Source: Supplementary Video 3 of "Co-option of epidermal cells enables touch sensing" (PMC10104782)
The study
The authors examine how touch-sensing bristles of the adult fly form during pupal life, and whether the surrounding epidermis plays any part. They follow one epidermal cell lying beside each abdominal bristle, which they call the F-Cell, using live imaging of pupae, electron microscopy and functional tests.

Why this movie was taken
It is part of the description of F-Cell morphology after the cell has acquired its identity. The driver 25c01-GAL4, from the argos locus, expresses membrane-localised GFP (myrGFP) in F-Cells; the signal is shown in grey and outlines the cell. Neighbouring bristle and epidermal cells are not labelled. Living pupae were imaged dorsally by confocal microscopy. The upper panel is labelled Top View and the lower Side View, apparently the same cell seen from two angles. Methods give 5 min between time points for time-lapses; the related text covers about 58 to 68 h after puparium formation, but no clock is visible in the frames seen. Scale bar probably 5 µm, as in the matching figures.

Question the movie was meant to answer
Does the shape of the F-Cell change during this period, and if so, how and when?

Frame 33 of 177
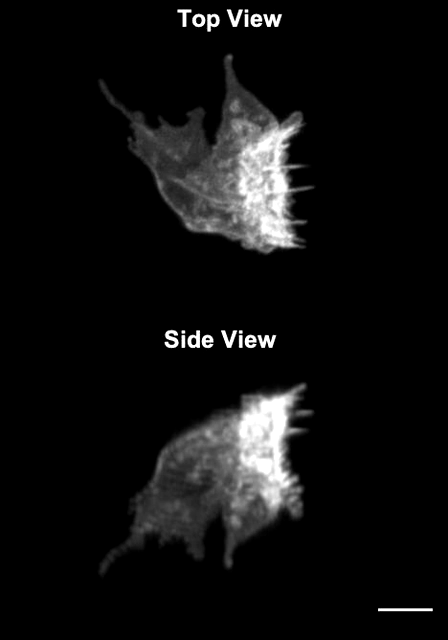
The tactile bristle is a small mechanosensory organ. An external shaft pivots in a socket, and a sheath cell wraps the dendrite of the single sensory neuron that fires when the shaft is deflected. These bristle cells come from one precursor lineage; the F-Cell instead is an epidermal cell beside them. Here 25c01-GAL4 drives myrGFP in the F-Cell, so its plasma membrane is outlined while the bristle cells and ordinary epidermis remain dark. This is the first image of a series titled 54–70 h after puparium formation (APF), so the cell is seen at about 54 h. The experiment asks whether a cell that already has its identity goes on to change shape, which might suit it to contact or support the organ.

At this point the F-Cell is already strongly polarised and irregular rather than a simple epidermal prism. One end carries dense myrGFP and bears straight, fine spikes about 2 µm long, if the bar is 5 µm. This end faces sideways, within the plane of the epidermis, and runs deep in the side view, so it is more likely a folded, membrane-rich flank turned toward the bristle than an apical surface; overlapping membrane or local reporter accumulation could also brighten it. The study's own electron microscopy at 58 h, from another bristle, shows an F-Cell pressed against the back of the socket cell with finger-like processes lying over it, and the spikes may be such fingers. Away from this face, the dimmer body splits into two lobes separated by a deep notch and ending in slender, filopodium-like processes, perhaps exploring between neighbours or along basal matrix. The cell forms no visible closed ring or sleeve, and a single frame cannot show which processes are growing or retracting.

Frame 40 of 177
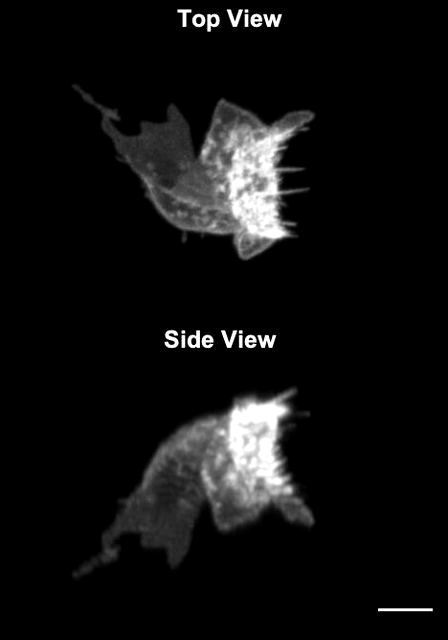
The F-Cell is remodelling its edges while keeping its overall polarity. Over roughly 45 min, if the 16 h of the title are spread evenly at about 6.7 min per frame, the lobe nearest the myrGFP-dense end withdraws its tapered process by about 4 µm, nearly all of it between frames 36 and 37, and then spreads into a blunt, broad margin. So abrupt a recoil suggests loss of an attachment under tension, followed by actin-driven spreading. The dimmer lobe instead throws its long process about 3 µm further out by frame 37 and then gives back half, ending only about 1.6 µm farther from the dense face, so the two lobes behave independently. A hair-thin protrusion seen at frame 39 is gone by frame 40, as expected of an exploratory filopodium.

The spikes on the dense face hold their positions throughout, so they are more likely stable, bundled-actin projections than searching filopodia. Beside that face, a rounded flap has enlarged at one corner, while the projection at the other keeps changing shape. These could be early attempts to reach around the unlabelled bristle, but no enclosure is visible.

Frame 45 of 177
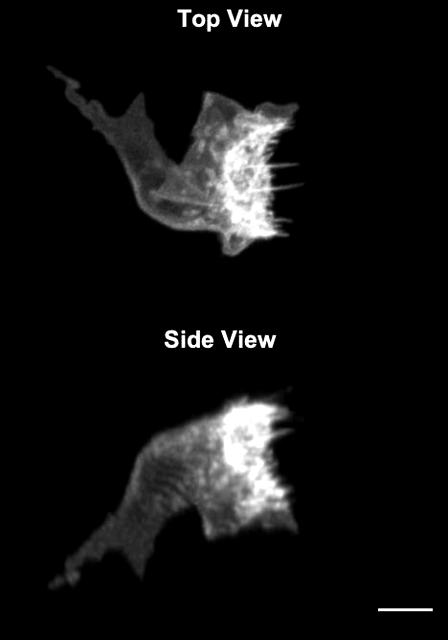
The F-Cell is drawing its far lobe out into a narrower arm while the myrGFP-dense face stays put. Allowing for a drift of the whole cell by about 1 µm, the arm's tip gains roughly 2 µm over about 35 min. The broad sheet behind it slims, and the notch between the lobes widens from about 4 to 6 µm. Actin-driven advance at an anchored tip, with contraction along the sheet's flanks, would produce this; pulling by moving neighbours could too, but they are unlabelled. The long process has now persisted and advanced, so it looks more like a leading extension than a passing probe.

The corner flap collapses at frame 41 and reforms by frame 42, and the opposite finger shortens into a blunt lobe. That weakens my earlier suggestion that these were starting to reach around the bristle; they behave more like cycling ruffles. The long spikes keep their spacing. Inside, myrGFP-bearing spots and short tubules rearrange every frame, probably endosomal membrane traffic, which could supply or recycle surface as the cell reshapes.

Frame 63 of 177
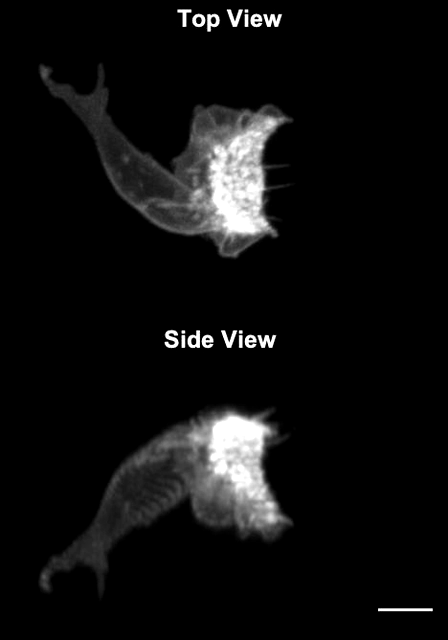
The F-Cell is sorting itself into two compartments: a compact, myrGFP-dense face and a smooth, slender arm. Over roughly 2 h the tip of the arm gains almost nothing relative to the face: it creeps about 1 µm farther by frame 51 and loses it again, so the advance I described earlier has stalled. Instead, the arm's side spur moves several micrometres outward, fastest up to frame 51, until it pairs with the long process as a fork on a narrow neck. The arm body is probably being remodelled behind an anchored tip.

The near lobe rounds up and its speckled membrane thins out, while the dense face becomes more uniform and loses much of its fringe of short projections. Consolidation of membrane into the face would fit, though reporter build-up or saturation could contribute. Its edge is now smoothly concave, as if moulding against an unlabelled neighbour, possibly the bristle. The two long spikes persist. The corner flap lengthens to a point around frames 51–54, then shortens, consistent with ruffling.

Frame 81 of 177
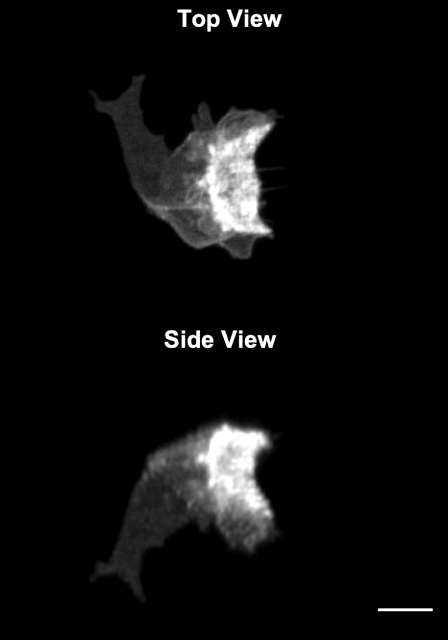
The F-Cell is now withdrawing its arm and gathering its body toward the myrGFP-dense face. Over about 2 h the two fork prongs move roughly 6 and 4 µm closer to the face, in spurts, with nearly half of the retraction after frame 75. The neck broadens as they come back, so the whole arm is shortening. Its bright rim and dark interior give way to uniform dim membrane in both views, as expected if it is thinning into a sheet while cytoplasm shifts toward the face. Weakening attachments and actomyosin contraction probably drive this, though movement of unlabelled neighbours could help. My earlier reading of a leading extension with an anchored tip no longer holds: any anchorage was temporary.

The face moves by less than 1 µm and keeps its two long spikes, suggesting it is the more stably attached end. Its edge stays concave in both views, as if cupped against an unlabelled structure. That is probably the socket cell of the bristle, because the study's electron microscopy at 58 h, which falls in this stretch, shows an F-Cell cupped against the socket cell. The near lobe sprouts short fingers from frame 69.

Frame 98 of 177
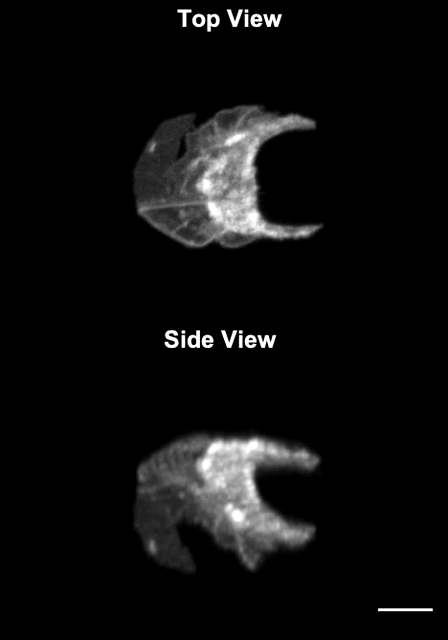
The F-Cell is now sending two arms around a rounded, unlabelled space, very probably occupied by the bristle, while continuing to pull in its far extension. Over roughly 1.9 h both corners of the myrGFP-dense face lengthen by about 4 µm, with little growth before frame 84 and both arms advancing together afterwards, turning a shallow concavity into a deep C about 9 µm across. The middle of the face hardly moves, so this is local growth at the corners, probably actin-driven and guided by the bristle surface, rather than migration of the cell. The C remains open, with the arms roughly parallel.

At the opposite end, the old extension shortens and curls back against the body, mainly after frame 87, and its fork collapses into a small membrane-rich spot. The face dims as the arms grow while the cell's total myrGFP signal barely changes, which fits membrane being redistributed into the arms, although the face was saturated earlier and bleaching could be hidden. The long spikes fade and shorten, the last to a stub under 1 µm at frame 98, so they were not permanent. My dismissal of early wrapping needs revising: the face corners do reach around, although the flaps beside them merely ruffled.

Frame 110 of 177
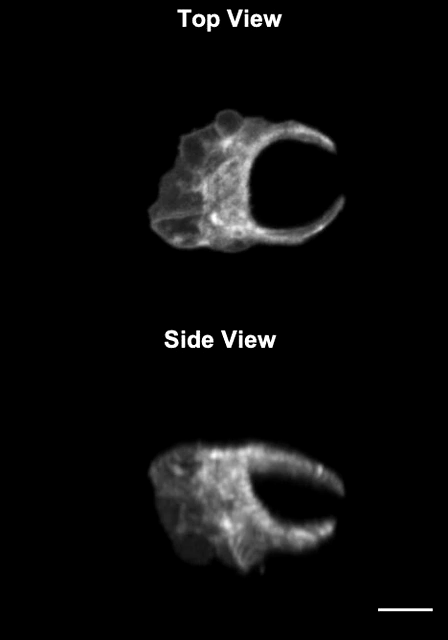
The F-Cell is closing its two arms around the unlabelled space, turning the open C into a near-ring. Over about 1.3 h, at about 6.7 min per frame, each arm lengthens from about 5.5 to 8 µm and bends inward, so the gap between the tips narrows fairly steadily from about 9 to 4.5 µm. The space narrows only slightly, from about 9.4 to 8.4 µm, and its border becomes rounder, so the arms mainly follow a curve rather than squeezing shut. That strengthens the idea that they grow by actin-driven extension along the surface of the bristle organ, though the bristle itself is unseen. The tapered tips have not met in either view.

Meanwhile the cell finishes folding away its old rear extension: the dim flap pulls in against the body, mostly by frame 104, and the notch beside it closes. Membrane and cytoplasm recovered there could feed the arms. A rounded, membrane-bound lobe on the flank persists for about an hour, too long for an ordinary bleb, whereas a fine rear filopodium at frame 106 is transient.

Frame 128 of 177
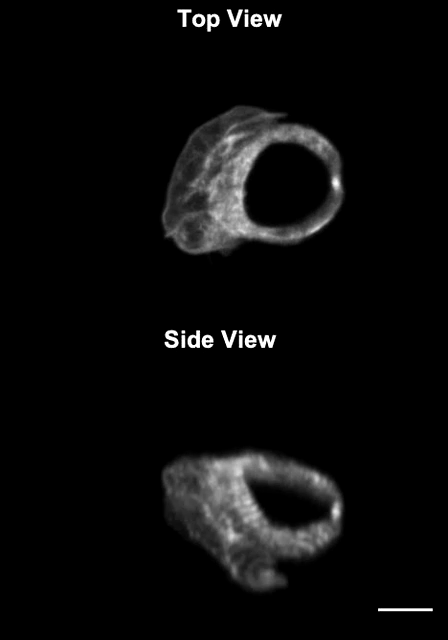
The F-Cell has closed its arms into a complete ring around the unlabelled space, almost certainly the bristle. Over about 2 h, at about 6.7 min per frame, the gap between the tips shrinks from 4.5 µm. The tips reach almost into contact at frame 121, draw apart to about 1 µm at frame 122, and meet again at frames 123–125 with a thin dark line still between them, so the first touch does not hold. The wall is continuous in both views at frame 126, about 64 h APF if the frames span 54–70 h evenly, and by frames 127–128 a compact myrGFP-rich spot sits at the meeting point. It probably marks two membranes pressed together or overlapping as the cell adheres to itself, perhaps through a cadherin-based junction. Membrane fusion is also possible, and a membrane marker cannot distinguish the two. Electron microscopy from the same study at 68 h, of another bristle, shows an F-Cell forming a complete ring around the socket cell, which supports this identity for the enclosed structure.

The enclosed space stays about 8 µm wide, so the arms closed by growing around it, not by constricting it.

Meanwhile, the cell body compacts toward the ring by about 1.3 µm. Its jagged rear smooths into a curved sheet and the rounded flank lobe is absorbed, while a pointed flap grows beside one arm's base from about frame 122. Protrusive activity therefore continues outside the ring.

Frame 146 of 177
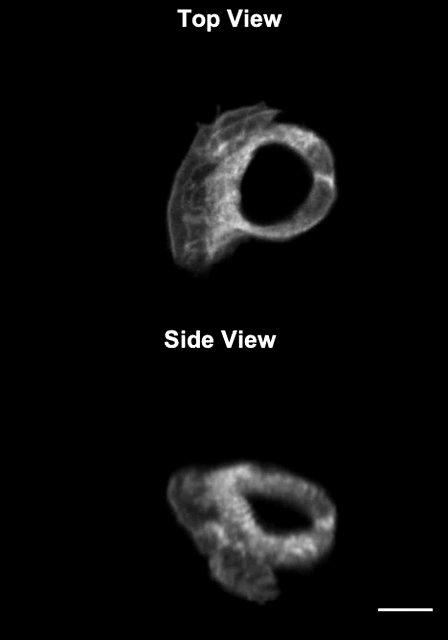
The F-Cell is turning its first point of self-contact into a broad seam that holds the ring closed. The compact myrGFP-rich spot lengthens into a line across the full thickness of the ring, most clearly from frame 137 onward, while the ring there thickens from about 1.2 to 2.2 µm. Contact has now lasted about two hours, and the line about one, so the two arm tips probably remain separate membranes joined by a self-junction. Fusion into one continuous tube would be expected to erase the line, so that possibility is weaker, though a small pore would be missed.

The arms beside the seam broaden and show dim interiors between brighter edges, probably as cytoplasm fills them. They bulge inward, narrowing the space from about 7.7 to 6.8 µm on the axis through the seam and by only about half as much across it, while the ring's outer border at the seam stays the same distance from the cell body. The space is thus less fixed than I suggested, but this looks like local thickening rather than purse-string constriction.

The rear corner sends out a ragged burst of protrusions at frame 137, then partly retracts into a smooth, elongated sheet; the flap beside the arm base keeps ruffling.

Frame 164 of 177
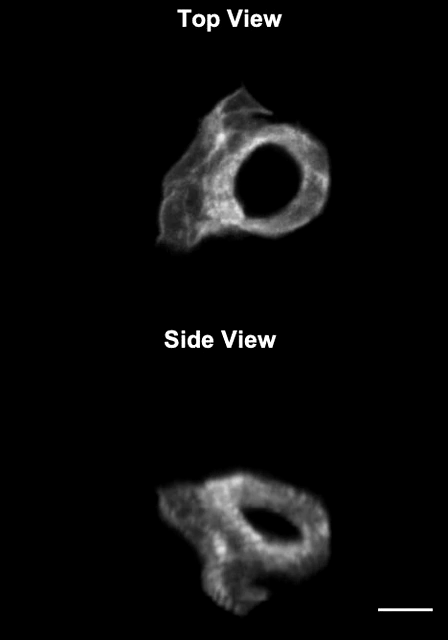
The F-Cell is thickening its closed ring inward, fitting it more tightly around the space that probably holds the bristle. Over about 2 h, at about 6.7 min per frame, the opening shrinks gradually from about 6.8 by 7.6 µm to 6.0 by 6.8 µm, losing about a fifth of its area, while the ring's outer outline changes much less. The narrowing is now about equal on both axes, and the wall at the seam thickens from about 2.2 to 2.8 µm. A nearly fixed outer border still argues for cytoplasm and membrane filling the wall rather than purse-string constriction, although an inner actomyosin belt could contribute unseen.

The seam persists: the line across the wall curves and becomes fainter, while the myrGFP-rich spot at its outer edge flickers but stays about twice as bright as the surrounding wall. The tips are probably overlapping more obliquely as their junction matures; gradual loss of the boundary by fusion is not excluded.

Outside the ring, the rear sheet loses its smooth curve mainly after frame 158, becoming notched, while the flap draws into a taller, pointed triangle. Uneven contraction between remaining attachments could explain this, as could pulling by unlabelled neighbours.

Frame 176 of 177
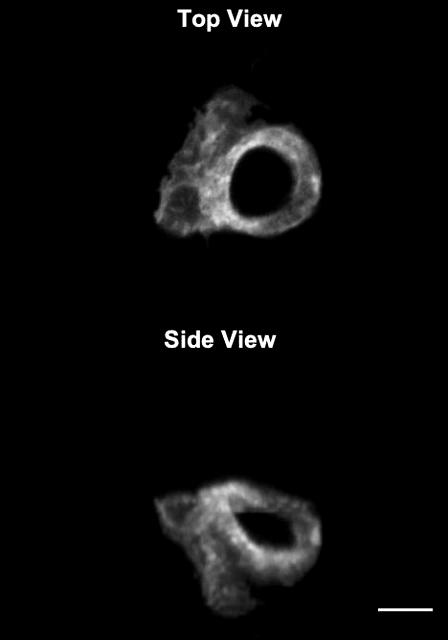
The F-Cell is keeping its ring closed while the rest of its surface becomes more active. Over about 1.3 h, at about 6.7 min per frame, the opening stops shrinking: it becomes a little rounder, about 6.1 by 6.5 µm, but its area stays near 31 µm², so its fit around the presumed bristle has settled. Ring and opening shift together by about 0.5 µm toward the cell body, and the wall at the seam thins slightly instead of thickening, so the inward filling has paused and nothing here indicates contraction of the ring; drift or movement of the underlying tissue would explain the shift. The seam keeps a compact myrGFP-rich outer spot, so a lasting self-junction remains more likely than complete fusion.

From about frame 172, the smooth rear margin sprouts many short, fine spikes and its dim sheet becomes mottled, while the flap loses its sharp point. The margin barely retreats, so these are more likely new actin-based protrusions or interdigitations than retraction fibres. A rounded, myrGFP-poor region about 3 µm wide persists in the rear lobe. It is probably the nucleus, since the study's electron microscopy of a 68 h F-Cell shows a rounded body of this kind in the cell body beside the ring, though a large vacuole would look similar.

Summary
The F-Cell, an epidermal cell rather than a member of the bristle lineage, reshapes itself from an irregular polarised cell into a closed ring around an unlabelled space, very probably the socket region of the bristle. The movie is titled 54–70 h after puparium formation (APF) and the cell is shown in frames 33–176, so times assume an even spread of about 6.7 min per frame.

At 54 h (frame 33) it has a myrGFP-dense face bearing fine spikes and a dimmer, lobed rear. By 57.4 h (frame 63) the rear is a forked arm and the face is slightly concave. The arm then withdraws and folds into the body, mostly by 62 h (frame 104), while from about 59.7 h (frame 84) the corners of the face lengthen into two arms. These form a deep C by 61.3 h (frame 98), first touch and part at about 63.9 h (frames 121–122), and close the ring by 64.4 h (frame 126). A seam forms where they meet, and the opening narrows from about 8 to 6 µm by 69 h, then holds to 70 h. Actin-driven extension guided by the bristle surface probably drives wrapping, followed by wall thickening.

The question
Yes, the F-Cell changes shape profoundly, and the movie shows this clearly for one cell. Frames 33–81 show rear remodelling and retraction; 84–98 show the arms lengthening from the face; 98–126 show them converging, touching and joining; 126–164 show the ring persisting, thickening and tightening; 164–176 show it stable. The ring arises by growth of two arms, which reach about 9 µm while the space narrows only from about 9.4 to 8.1 µm.

Electron microscopy videos from the same study, of other bristles, agree: at 58 h the F-Cell is cupped against the socket cell, and at 68 h it encircles it completely. The answer remains partial on exact timing and mechanism. No running clock is visible, and the 5 min interval in the Methods would make these 144 images only about 12 h, so ages within the movie are approximate. The bristle, actin and myosin are unlabelled here, so the forces remain inferred.

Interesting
First, the cell contacts itself. The first contact is lost within a frame, and after closure a myrGFP-rich seam persists from about frame 127, fading along its length to an outer spot by 176. This could be a self-junction (fairly confident), or slow fusion. In other work, C. elegans excretory tube cells wrap and form a self-junction, which one keeps and another removes by fusing with itself within about an hour [PMC5931541]; the F-Cell seam outlasts that several-fold. E-cadherin imaging, electron microscopy of the seam, or photobleaching myrGFP in one arm and watching for recovery across the seam would help distinguish these.

Second, rear withdrawal overlaps arm growth, and the face dims as the arms lengthen while the whole-cell signal stays level to frame 98. The cell may recycle membrane and cytoplasm from one end to the other (low to moderate confidence; both could simply follow one polarity programme, early saturation hides part of the signal, and the whole-cell signal falls by about a quarter between frames 98 and 123). Photoconverting a membrane marker in the rear, or blocking endocytosis acutely in F-Cells, would test this.

Third, the opening narrows after closure as the wall thickens inward behind a nearly stable outer outline, then stops. This may fit the cell snugly to the socket, perhaps helping transmit force (low confidence). Imaging the bristle and myosin together, laser-cutting the ring, and blocking myosin after closure, followed by touch-response recordings, would test it.

